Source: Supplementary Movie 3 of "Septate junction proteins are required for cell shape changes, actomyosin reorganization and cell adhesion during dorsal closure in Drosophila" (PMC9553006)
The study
The authors film living Drosophila embryos during dorsal closure, when the lateral epidermal sheets move over the amnioserosa, the tissue temporarily covering the dorsal surface. They compare wild type with mutants of three core septate junction genes (cora, Mcr, Nrx-IV) and ask what these proteins do in this process.

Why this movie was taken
It is the cora4 (strong loss-of-function) example in a set of four, the others being wild type, Mcr1 and Nrx-IV4304. Single greyscale panel, dorsal view. The signal is tdTomato-tagged E-cadherin (shg knock-in), which outlines cells at their junctions. Each frame is a projection of 8-20 planes, 2.4 µm apart, from a spinning disc confocal with a 20X objective. One frame every 10 min, 37 frames, so about 6 h if every time point is kept. No clock or scale bar is seen in the frames checked; which end is anterior is not stated.

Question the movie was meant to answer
In a cora4 embryo, how do the dorsal opening, the tissues around it and the E-cadherin signal behave over time?

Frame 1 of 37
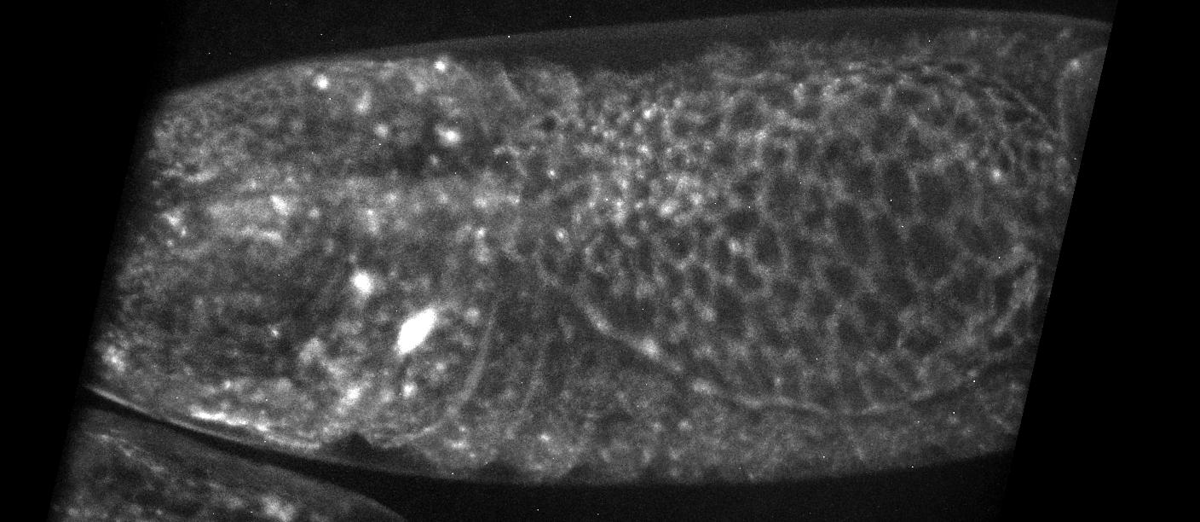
The amnioserosa still covers a wide, rounded dorsal opening in this cora4 embryo, so germband retraction is ending and closure is only at its onset. Its large polygonal cells, outlined by E-cadherin, lie between two lateral epidermal sheets. On the flank seen more fully, the epidermal leading edge forms a smooth, continuous line rich in E-cadherin, and furrows cross the epidermis behind it. The lobed, brightly speckled end is probably the head, and its very bright bodies can't be identified from this marker.

In wild type, amnioserosa cells pulse, constrict their apices and eventually leave the surface, pulling the epidermis dorsally. An actomyosin cable along the leading edge adds tension, and the sheets zip together from the corners (canthi). Adherens junctions carry these forces between cells. Coracle, a FERM-domain protein, binds Nrx-IV in the septate junctions, best known as the paracellular barrier. At this stage that barrier has not yet formed and septate junction proteins are spread along the lateral membrane (PMC8006247), so the experiment asks about a role in force-driven movement apart from sealing.

At this point the amnioserosa is a connected sheet with no obvious tear. Cells toward the head have smaller apices and dense E-cadherin puncta, while those farther back are broad. The wild-type movie starts with smaller head-side cells too, so this gradient is probably normal for the stage and need not mean early constriction; tissue curvature in the projection may exaggerate it.

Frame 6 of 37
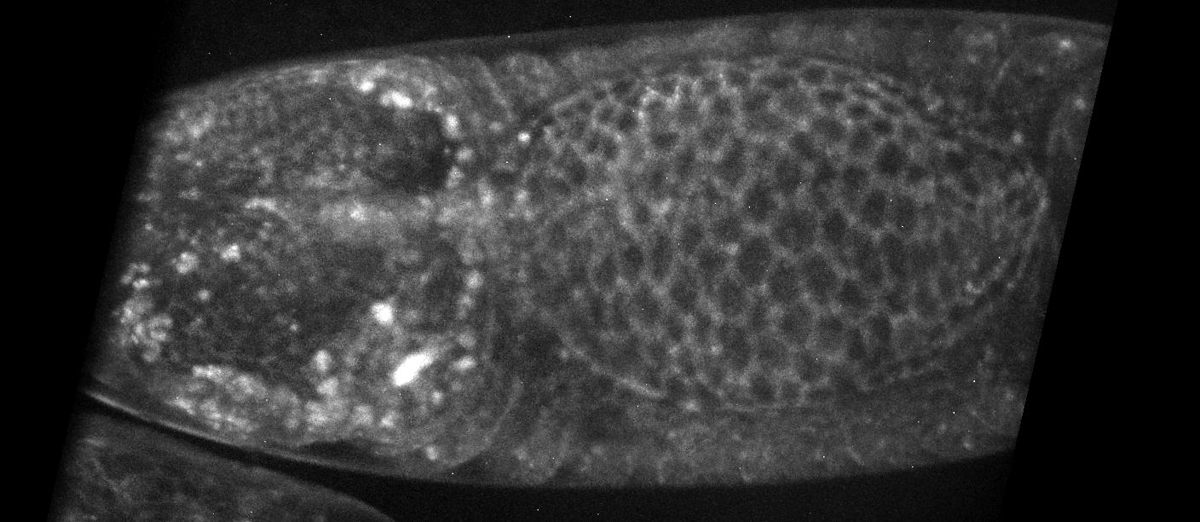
The amnioserosa in this cora4 embryo has become a more evenly packed sheet, but the epidermis has made little net advance over these roughly 50 minutes. The opening is now a clear oval with about the same maximum width. Leading edges show along both flanks and converge at the rear, where a canthus is taking shape. This fits the end of germband retraction and the onset of closure. A slight roll could also have brought the far flank into view.

The dense E-cadherin puncta near the head fade gradually, leaving more continuous outlines, while the broad rear cells become rounder and somewhat smaller. Apices across the sheet thus become more alike, which suits a tissue settling after retraction better than local constriction near the head. Junctions may be straightening as tension evens out, though focus could contribute. The sheet remains untorn, so adhesion holds without normal Coracle.

In the head, bright bodies shift and gather around the lobes; they may be macrophages carrying debris, but this marker cannot identify them.

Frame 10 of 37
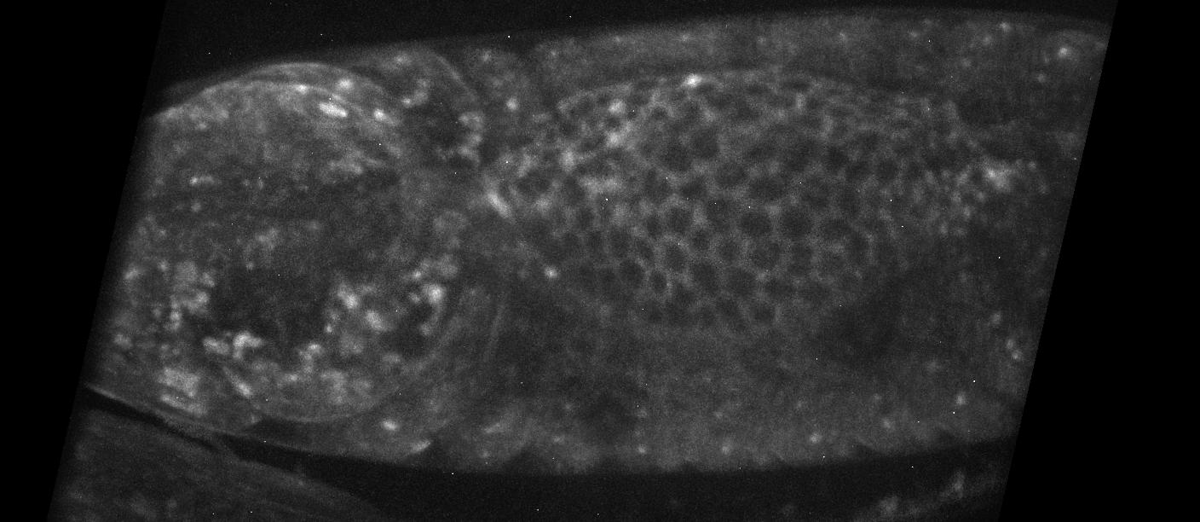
Dorsal closure is now clearly advancing in this cora4 embryo. Over about 40 minutes, the opening loses roughly a quarter of its maximum width and changes from an oval to an eye shape with pointed ends. It shortens little, so the flank sheets are moving dorsally faster than the canthi are zipping inward. Most visible movement comes from the more fully seen flank. The other leading edge hardly retreats, so rolling alone is unlikely to explain the narrowing, although the fuller flank shifts as a block between frames 9 and 10 and that last step may be partly roll.

E-cadherin rises at the rear canthus by frame 8, forming a bright wedge of packed junctions, and a short bright streak marks the head-end canthus by frame 10. Amnioserosa cells there are probably crowded and constricted as the sheets converge. Central cells remain polygonal with similar apices, while fewer rows span the opening; marginal cells may be constricting or slipping under the epidermis.

The sheet stays intact, so force transmission does not visibly fail without normal Coracle. Junctions dim across the whole embryo in a single step at frame 10, as they do once in the wild-type movie, so this is probably an imaging change and not loss of E-cadherin.

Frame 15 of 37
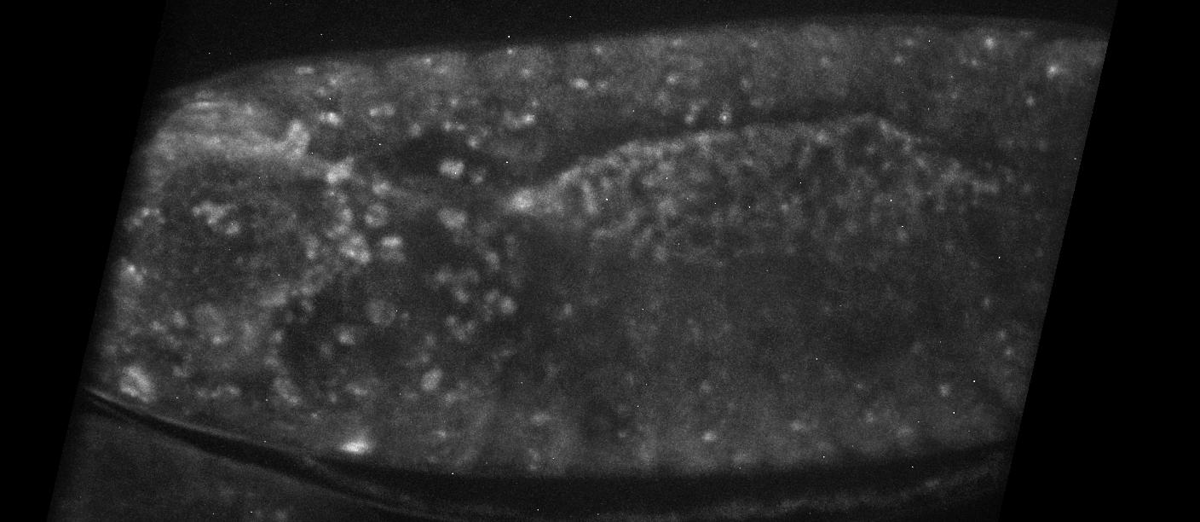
The amnioserosa is contracting quickly in this cora4 embryo: its exposed width falls by nearly half in about 50 minutes while its length changes little. Both flanks now advance, so closure is no longer as one-sided as in my last note. The less fully seen leading edge, which had hardly moved before, now moves dorsally at a steady pace through frame 15, and its flank epidermis moves with it; a slow roll toward the other flank could add to this advance. The canthi still zip slowly, although E-cadherin stays concentrated at the head-end one.

Amnioserosa cells keep clear polygonal outlines until about frame 12, then become smaller and irregular, with granular, blurred E-cadherin by frame 15. Apical constriction probably crowds and crumples their junctions, but the sheet sinking out of focus or some junctional loss could look similar. One leading edge stays sharp beside a dark band, probably a groove; the other fades into the epidermis. No tear is visible.

In the head, the smooth lobe outlines break up and rounded bright bodies scatter toward the neck. Head involution might rearrange tissue this way, but these bodies could also be macrophages or loosened cells.

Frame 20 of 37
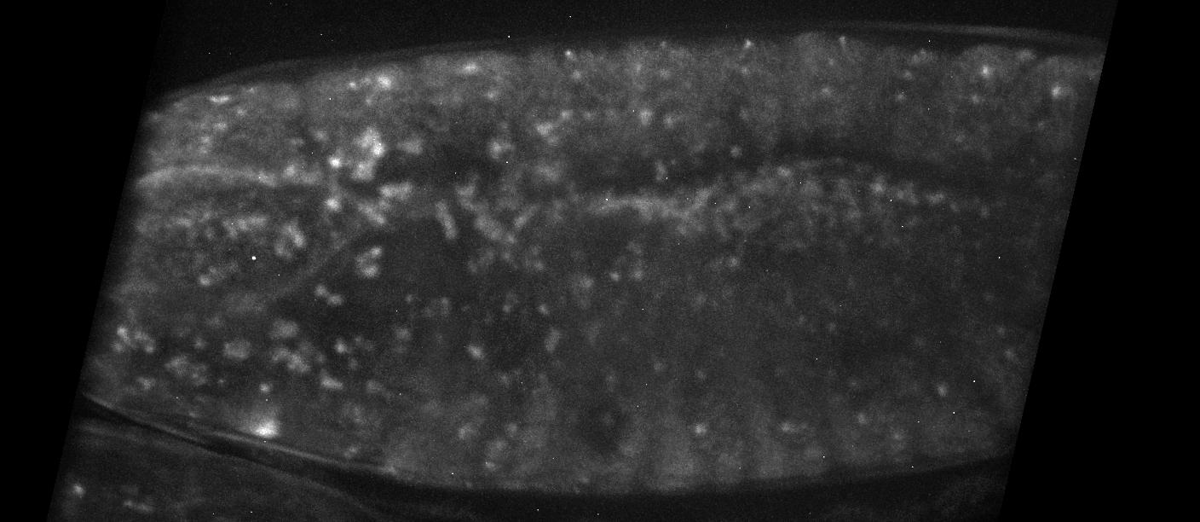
Dorsal closure enters its late phase in this cora4 embryo, and closing is now uneven along the opening. In the half nearer the head, the flanks nearly meet and the amnioserosa shrinks to a narrow band rich in E-cadherin, clearest in frames 19 and 20. Farther back it remains an open wedge, roughly half its earlier width. The head-end canthus no longer forms one bright point, and the opening shortens mainly there while the rear tip hardly moves. The band probably combines crowded, constricted amnioserosa apices with the first epidermal seam; E-cadherin cannot separate them.

Both leading edges converge steadily without visible tearing or recoil, so force transmission still works without normal Coracle, though its speed cannot be judged without wild type.

In the head, smooth lobes give way to thin margins converging in a V toward the neck, consistent with folding during head involution. Bright bodies there change position and shape between frames, some becoming elongated, which favours motile macrophages carrying debris over passively displaced cells but does not prove it.

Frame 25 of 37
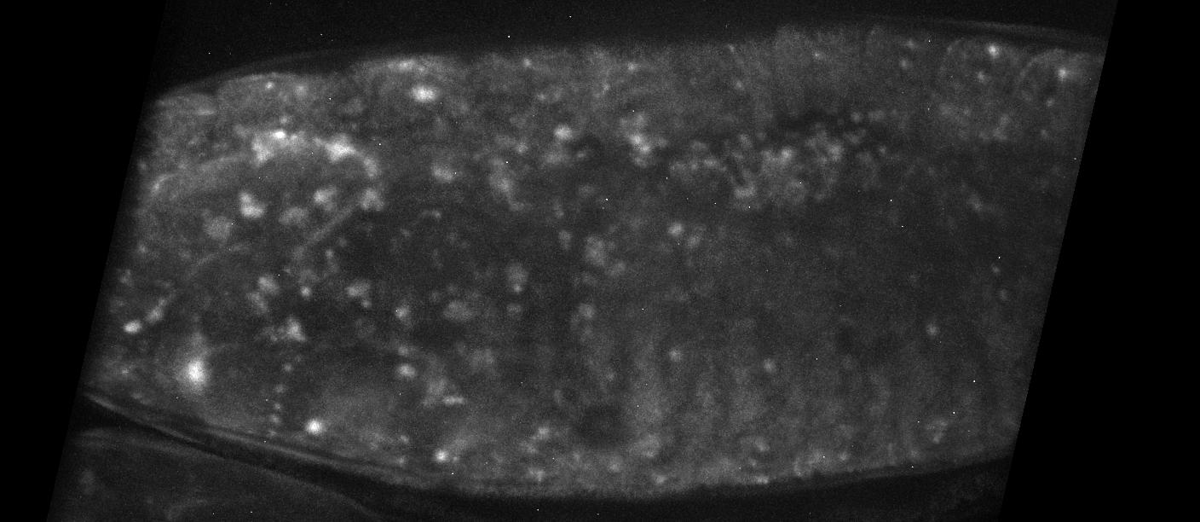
The flanks stop converging in this cora4 embryo while its amnioserosa loses its sheet organisation. The rear wedge keeps about the same width after frame 20, although it shortens from both ends into an island of rounded, E-cadherin-bright bodies that are more separated by frame 25. The narrow head-side band is continuous through frame 21, then breaks into clumps, so my last note probably gave the epidermal seam too much weight: amnioserosa cells likely made up most of that band.

In wild type, the amnioserosa is eliminated by the end of closure, with some cells delaminating by apoptosis (PMC12402285). In the wild-type movie, however, the remnant shrinks into one continuous bright midline that then disappears. This embryo makes no such line, so early loss of cell contacts or weak zipping seems more likely than normal internalisation. From frame 21 the embryo rolls, carrying both flanks and the remnant toward the less fully seen side, so that flank's apparent retreat does not show recoil. A dark groove still borders the remnant there.

In the head, the V-shaped margins develop into a blunt arch by frame 25, suggesting continued folding during head involution. Bright bodies keep changing position and shape around it, still compatible with macrophages.

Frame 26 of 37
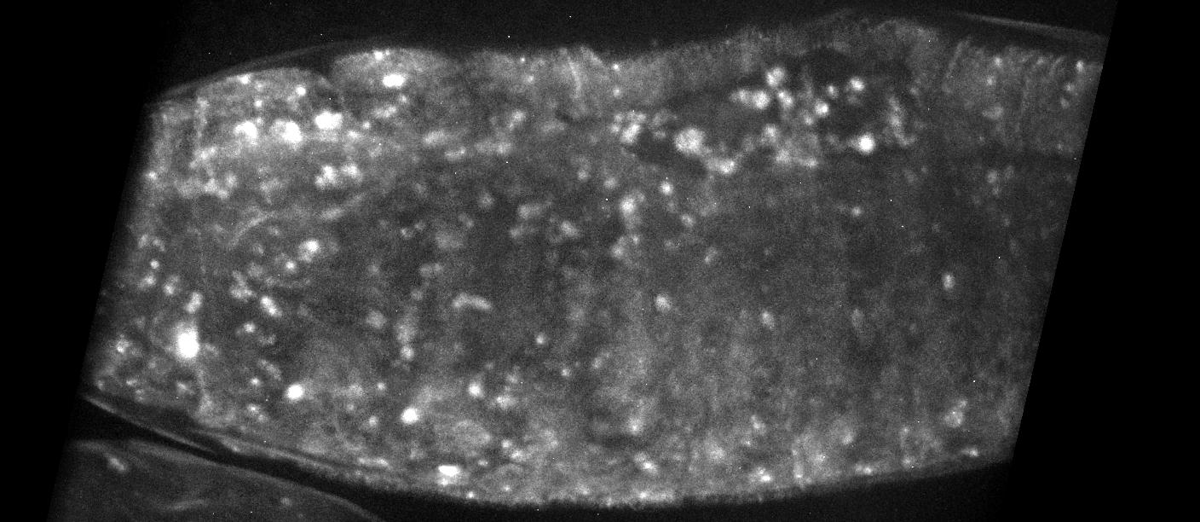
The remnant of the amnioserosa in this cora4 embryo now appears as fewer, rounder, brighter bodies scattered through a dark pocket. The pocket covers about the same area that the remnant and its bordering groove filled in the previous frame, so the gap has not clearly widened; what changed is that granular tissue no longer fills it. The whole embryo also brightens and sharpens in a single step, as happens once at a late stage in the wild-type movie, so altered imaging explains at least part of the new contrast. The roll toward the less fully seen flank continues, and the time between these two frames may not be the usual interval.

The pocket's outer side lies against the epidermis of that flank, which suggests the remnant has lost contact with it or sunk beneath it. The rounded bodies fit dying, detached amnioserosa cells, or macrophages engulfing them. Normal internalisation remains possible, but no comparable dark pocket appears in the wild-type movie, so incomplete closure is more plausible.

In the head, the arch loses its outline, but roll and altered imaging leave further folding uncertain.

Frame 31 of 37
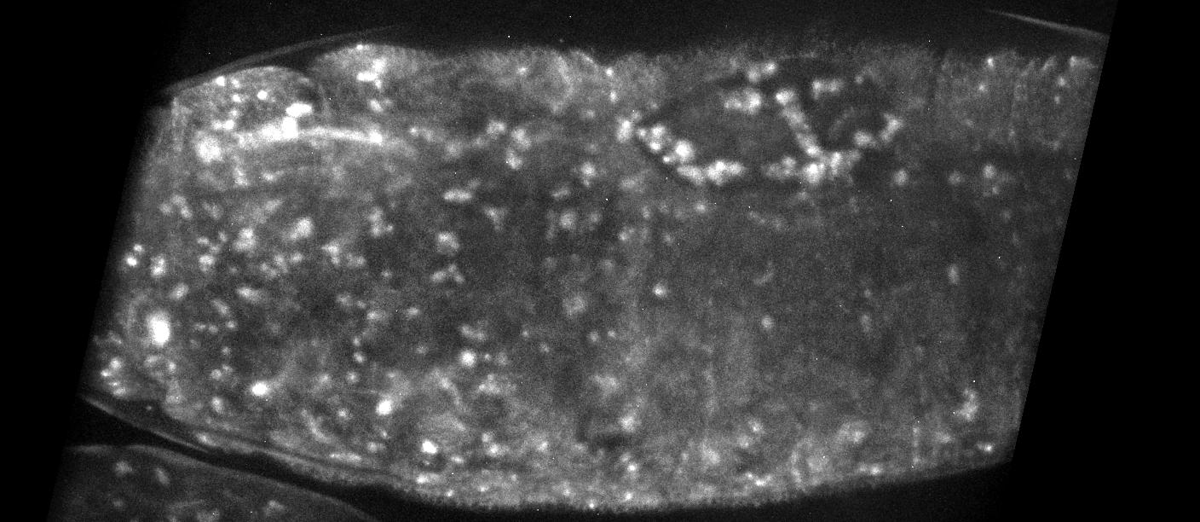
The dorsal opening in this cora4 embryo has stopped closing, at least toward the rear. Over these roughly 50 minutes, the dark pocket keeps nearly the same outline, while the bright bodies scattered through it gather into beaded chains. By frame 29 they border two rounded, dim lobes with a chain crossing between them, an arrangement that persists to frame 31. The bodies are therefore organised around underlying structures.

The lobes are probably midgut or yolk-filled gut bulging beneath or through the gap, with the crossing chain in a groove, perhaps a midgut constriction. The embryo's outline beside the pocket also swells outward at first and flattens by frame 31, which would fit a bulge settling back. The beads could be amnioserosa remnants or macrophages collecting along these borders. In the wild-type movie, similar bodies line up in rows and arcs after closure, so the chains alone do not show a hole; the sharply bordered pocket, absent there, is the better evidence for one. Thin, poorly resolved epidermis could still cover the gut.

In the head, a lengthwise band rich in E-cadherin sharpens. It can be followed back to the upper arm of the earlier V, so it is probably the same head-involution fold coming back into focus or gathering junctions. Nearby small bodies keep rearranging, again consistent with motile macrophages.

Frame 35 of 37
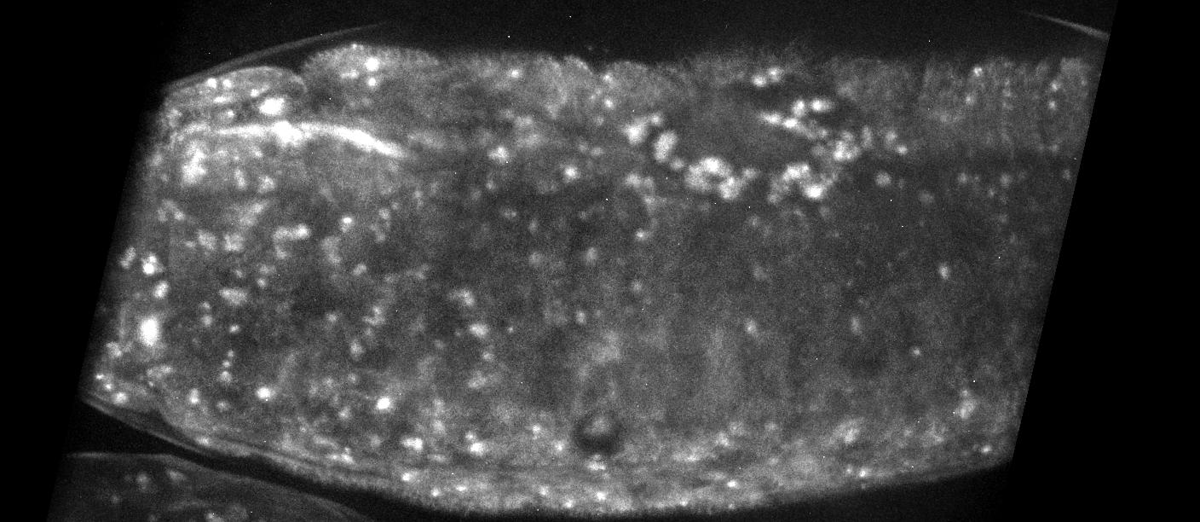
The pocket in this cora4 embryo becomes smaller and less distinct without a visible midline seam. Its smaller rear lobe is lost among crowding bodies from frame 33, which shortens the pocket by about 15%, and its interior brightens toward the level of the surrounding tissue by frame 35. Slow late narrowing, tissue or epidermis filling the pocket, or a focal shift could each explain this, so my view that closing had stopped now needs a caveat.

The bright bodies are actively rearranging. The chain that crossed between the two lobes breaks up by frame 33, and bodies line up there again at a shallower angle in frames 34 and 35. That weakens my suggestion that the chain marked a midgut constriction, since a fixed groove should have held it in place. Along the head-side and inner rim, neighbouring beads draw into larger clumps, and some stretch out and round up again between frames. Such independent movement favours macrophages loaded with E-cadherin-bearing amnioserosa debris, although gut movements could jostle dead remnants similarly. The larger lobe persists.

In the head, the E-cadherin-rich band becomes brighter and more continuous and bends at its rear end, strengthening the reading of an epithelial fold.

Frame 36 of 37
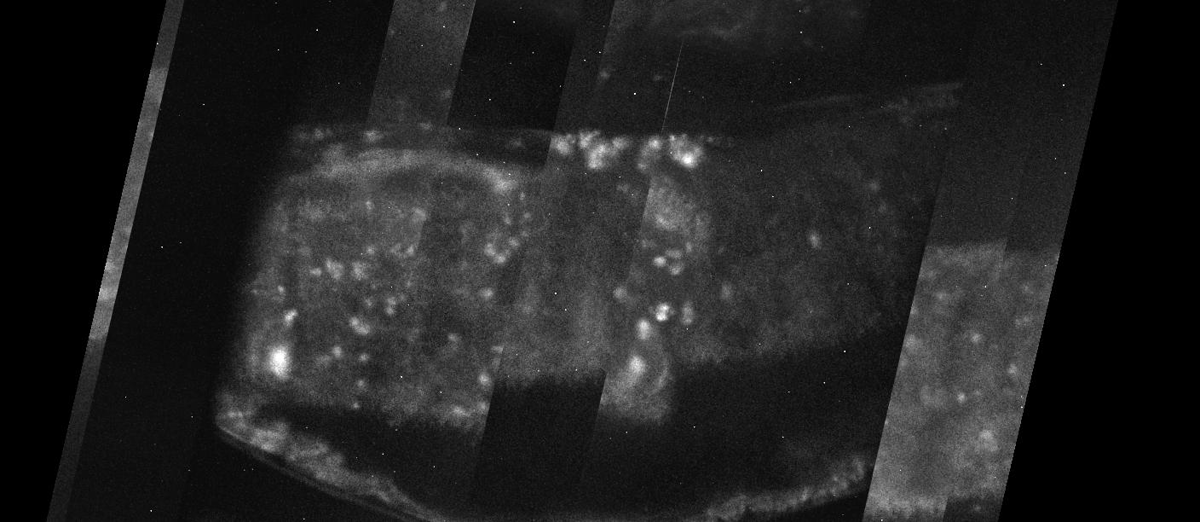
No change in the dorsal opening of this cora4 embryo can be established over these 10 minutes. The tissue appears cut into straight-edged blocks that crosscut anatomy, so parts of the image have been misplaced; the sudden dimming and dark spaces are therefore not evidence of tearing or E-cadherin loss.

Some structures survive the disruption. The E-cadherin-rich fold in the head is still a curved band, though blurred, and scattered bright bodies remain around it. Two clumps near the dorsal gap keep much the same spacing as the pair along its inner rim before, so they are probably the same bodies, but the gap's outline and lobes cannot be followed.

The wild-type movie breaks up in the same way in its second-to-last frame, so the microscope's positioning probably failed, and nothing here needs a twitch or roll of the embryo. Whether the gap has closed cannot be judged from this frame.

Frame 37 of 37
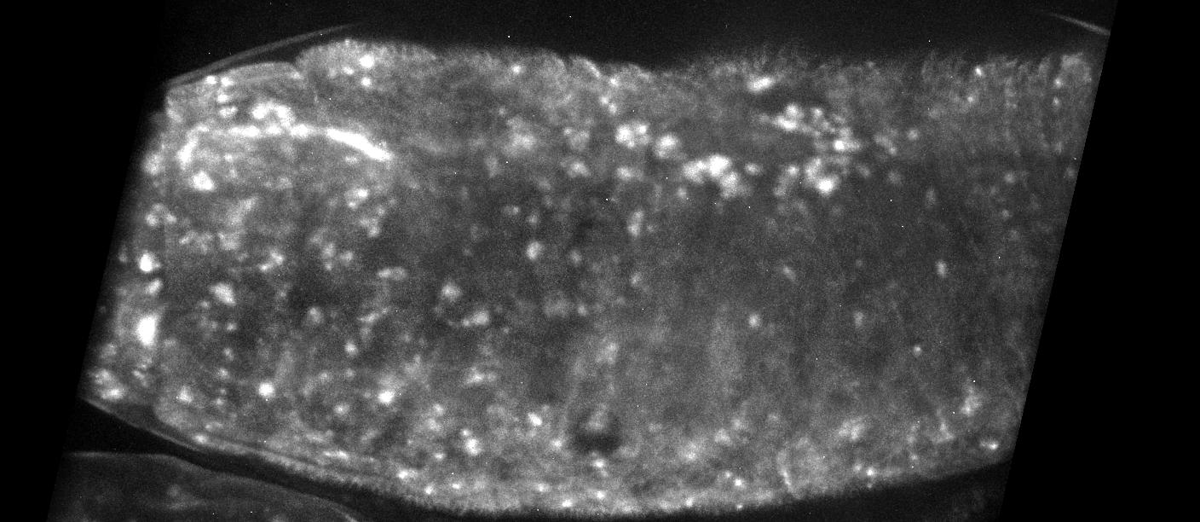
The tissue of this cora4 embryo is continuous again, which confirms that the blocks and dimming in frame 36 were an imaging disruption and not tearing or E-cadherin loss. The E-cadherin-rich band in the head is sharp and now hooks at its front end. It probably marks apical junctions packed along a fold of head involution, though the lumen of the developing pharynx could look similar.

Rounded bright bodies still cluster around the former rear gap, with a chain along its inner, head-side border and another group farther back. They probably remain amnioserosa debris, free or inside macrophages. The two lobes are no longer distinct, only a small dark patch is left, and the rest of the pocket is as bright as the tissue beside it. Late covering or filling of the gap is therefore possible, as is a focal change; the absence of a midline seam leaves defective closure likely but a permanent hole unproven.

Across the movie, this embryo contracts its amnioserosa and brings the flanks close without normal Coracle. The visible trouble comes late, when the flanks stop converging, the amnioserosa fragments, and a rear pocket lasts for many frames. In the wild-type movie the flanks instead meet in a continuous seam. Attributing the difference to Coracle requires more embryos.

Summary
In dorsal closure, the amnioserosa contracts, a tense leading edge forms along each epidermal flank, and the canthi zip the flanks together, with E-cadherin junctions carrying the forces. In this cora4 embryo, the amnioserosa begins as a connected polygonal sheet and the opening narrows little for about 50 min. It then loses about a quarter of its width by 90 min and nearly half the remainder by 140 min, changing little in length. Its junctions become granular, probably because apices crowd and crumple, although focus contributes. By 190 min the head-side half is a narrow band while the rear stays an open wedge. The flanks then stop converging: the wedge keeps its width, the band breaks up, and by 240 min the remnant is a cluster of rounded, E-cadherin-bright bodies. From frame 26 these lie around a dark pocket with dim lobes, which is stable to frame 31, then shortens and brightens. Frame 36 is disrupted by imaging. By frame 37 only a small dark patch and the bodies remain, without a midline seam.

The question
The movie answers partly. Frames 6-20 show that the amnioserosa can contract and the flanks converge without normal Coracle; no tear or recoil is visible. In the wild-type movie, narrowing from full to about a quarter width takes about 100 min, against 140 min here, and the flanks then meet in a continuous E-cadherin-rich seam. This embryo forms no seam, and its sharply bordered pocket has no wild-type counterpart, so late closure is probably defective. A permanent hole is not shown, because the pocket fades by frames 35-37. Among cora4 embryos that made cuticle, about 28% had dorsal closure defects and 80% head involution defects (PMC4978892), so failure varies. Whole-image brightness steps at frames 10 and 26 also occur in wild type, and timing after frame 25 may be unreliable; brightness cannot be read as E-cadherin level.

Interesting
First, zipping lags behind flank advance. When the opening is about 40% of its maximum width, it keeps about 90% of its length here and in the Mcr1 movie, but about 75% in wild type. Weak zipping is probable, with moderate confidence from one embryo each. Canthus tracking in staged embryos, with laser cuts in the amnioserosa and leading edge, would test this.

Second, E-cadherin-bright bodies persist around the rear pocket and rearrange (frames 26-37). They could be detached amnioserosa cells or macrophages carrying their debris; I favour macrophages moderately. Similar bodies form rows after wild-type closure, so they do not by themselves mark failure. Separate amnioserosa and macrophage labels, with a caspase reporter, would distinguish them, and an epidermal membrane marker would show whether they are covered.

Third, a curved E-cadherin-rich band in the head, traceable from about frame 17, sharpens again in frames 28-37. It is probably a fold of head involution, perhaps stalled, or pharyngeal epithelium; confidence is low to moderate. Optical sections in wild type and cora4, followed by larval cuticle preparations, would help.

